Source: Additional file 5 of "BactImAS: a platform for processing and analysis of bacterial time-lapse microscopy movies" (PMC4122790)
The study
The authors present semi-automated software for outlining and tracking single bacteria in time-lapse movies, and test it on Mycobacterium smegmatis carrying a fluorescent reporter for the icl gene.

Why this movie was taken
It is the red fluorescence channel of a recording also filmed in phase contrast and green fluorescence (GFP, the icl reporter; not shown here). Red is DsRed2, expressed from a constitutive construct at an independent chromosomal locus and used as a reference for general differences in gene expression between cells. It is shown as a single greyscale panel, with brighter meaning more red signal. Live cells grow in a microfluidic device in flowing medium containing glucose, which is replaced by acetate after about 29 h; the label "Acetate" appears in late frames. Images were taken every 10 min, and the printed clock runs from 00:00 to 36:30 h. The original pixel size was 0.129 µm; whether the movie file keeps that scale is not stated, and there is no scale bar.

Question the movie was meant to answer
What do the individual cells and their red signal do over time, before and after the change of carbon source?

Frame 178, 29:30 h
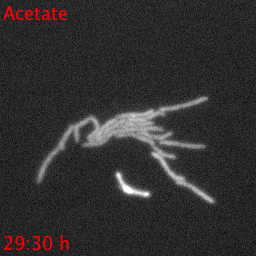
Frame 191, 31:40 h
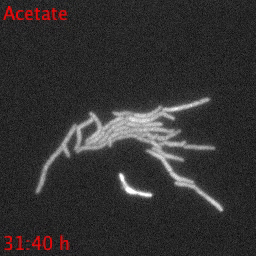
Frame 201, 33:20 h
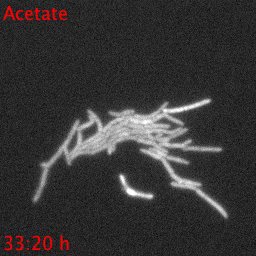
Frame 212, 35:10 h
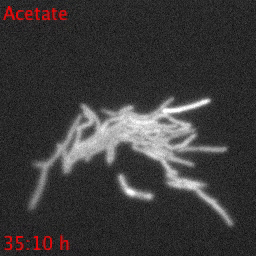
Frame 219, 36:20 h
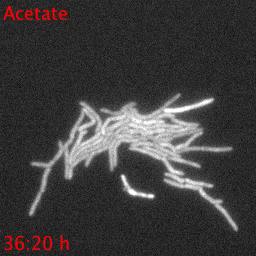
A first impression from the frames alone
One cell stops elongating within about half an hour of the acetate label and then brightens strongly in DsRed2 while its relatives keep growing. Seen: the outer cell of the upper arm advances normally on glucose, stops near 29:20 and gains almost no length to 36:30. Its DsRed2 rises until it is the brightest cell in the field. Other outer cells keep extending. From the companion GFP movie as recorded in the notes: its icl reporter stays low for about six hours and begins to rise only late. Established: a stable protein accumulates if synthesis continues without growth dilution. Inference: this is a single-cell failure or long delay in the glucose-to-acetate switch, in a cell still able to make protein. Low icl could be a cause or a result of the arrest, and one cell cannot show a frequency. Arrest by chance at the switch, or for local mechanical reasons, is not excluded.

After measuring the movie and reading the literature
Two sister bacteria stall after food switch
When sugar was replaced by acetate, two sister bacteria out of 26 cells in a colony stopped growing for about five hours while still building up a red protein, and near the end of the movie their acetate-use reporter began to rise and the outer one's tip crept forward again.

What cannot be tested comes first. There is one field, one switch, no glucose-to-glucose control and no viability stain, so whether acetate caused this event is open.

Of about 26 cells in the colony at the switch, 24 divided again before the end and 2 did not (Fig. 5A). Those two are sisters, born at 27:40, and form the outer end of the upper arm. The first reader saw them as one cell. The tip, growing at 5.5 px/h, stops at 29.44±0.05 h, about 35 minutes after the acetate label, and stays still for about five hours in phase, red and green, while a neighbouring arm advances at over 3 px/h.

They go on making or maturing red protein. Red in the outer sister rises 1.7-fold before the display clips, against about 1.2-fold in a growing end cell. The pace is near what undiluted synthesis predicts for a 5-6 h doubling time, an inference that needs a roughly linear display.

The arrest begins to lift. The icl reporter rises late, at 34.5 h in the outer sister and 35.7 h in the inner one, where glow from neighbours is harder to exclude. The outer tip moves again at 0.76±0.13 px/h in phase, while beads beside it stay put. This gain is small, 1-1.5 px, and was shown for one sister of two. Onset estimates run from 34.0 to 35.2 h across channels, so the order of reporter and growth is unknown.

Several measurements limit a wider claim. The arm's green signal before the switch was ordinary, so low prior icl does not explain the stall. Another lineage divided while its green signal was still low, so low icl alone does not stop growth. A separate lower cell stopped and reddened on glucose, so neither arrest nor reddening requires acetate, and coincidence remains a rival at about 20%.

I opened all five figures. The paper plots the two undivided, low-green branches and speaks of heterogeneity between siblings, but the passages read do not describe the stall time, red build-up or restart. The nearest paper, PMC3640066, reports variable lags, exit correlated with operon induction, and correlated sisters in E. coli; PMC4299493 reports growing and non-growing cells after a shift to acetate. What is left as new is a single mycobacterial example: a new case of a known kind. Repeat switches with controls would be needed to go further.

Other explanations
Chance arrest unrelated to acetate (about 20%): the isolated cell is a precedent on glucose; timing within 35 min of the label, and 2 of 2 sisters together, speak for the switch but one pair cannot decide it. Death or permanent failure (about 5%): red keeps rising, GFP rises late, phase tip advances. Artefact of drift, focus or brightness (under 5% for the stall, about 10% for the small restart): phase, red and green agree on the rate and beads do not drift. Mechanical block (about 5%): beads touch the side and a particle lies about 7 px above the tip, but the tip had passed beads without slowing. Local lack of acetate (about 3%): the adjacent inner cell induces and grows. Slow DsRed2 maturation as sole cause of reddening (about 10%): rise stays near linear for about 5 h. Late GFP as neighbour glow (about 5% for outer sister, about 30% for inner): the outer is farther from the colony and rises more, with a sharp step between them; the inner lies next to bright cells.

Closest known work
Nearest: PMC3640066 (opened), E. coli glucose to lactose, single cells: growth arrest, broad lags, about 5% never recovering, resumption correlated with operon induction (r2=0.85), sister lags correlated (r2=0.52). Left as new: species, acetate, arrest in a small minority, and constitutive red protein rising during the lag.
PMC4299493 (opened): E. coli glucose to acetate gives growing and viable non-growing cells (adapted fraction about 0.5). Differs: population dye assay; its non-growers resume on glycolytic conditions, here the restart is on acetate.
PMC4999502 (opened): mycobacterial icl/icd flux; its glucose-acetate time-lapse is E. coli; no mycobacterial single-cell lag in passages read.
PMC5042079 (opened): fluorescence dilution in mycobacteria; same dilution principle, different design.
Not opened: PMC13298992 (arrested Mtb in acid), PMC12642563 (yeast arresters/recoverers), PMC8534289 (E. coli glucose-xylose lag).

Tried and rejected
Registration on a region with growing cells drifted; replaced by debris matching. Automated tips failed early and on the lower arm late; not used. Red-profile septum search unstable. Slightly early GFP rise (about 42 to 60, 29-31 h) is mixed with focus and glow and not interpreted. Rejected: permanent failure or death; low prior icl as cause. Narrowed after checks: my first claim that the sisters leave arrest one after the other, with icl and growth starting together, is cut to a GFP rise in both and small growth in one, because inner-sister growth was not shown and onsets differ by up to about 1.2 h between channels.

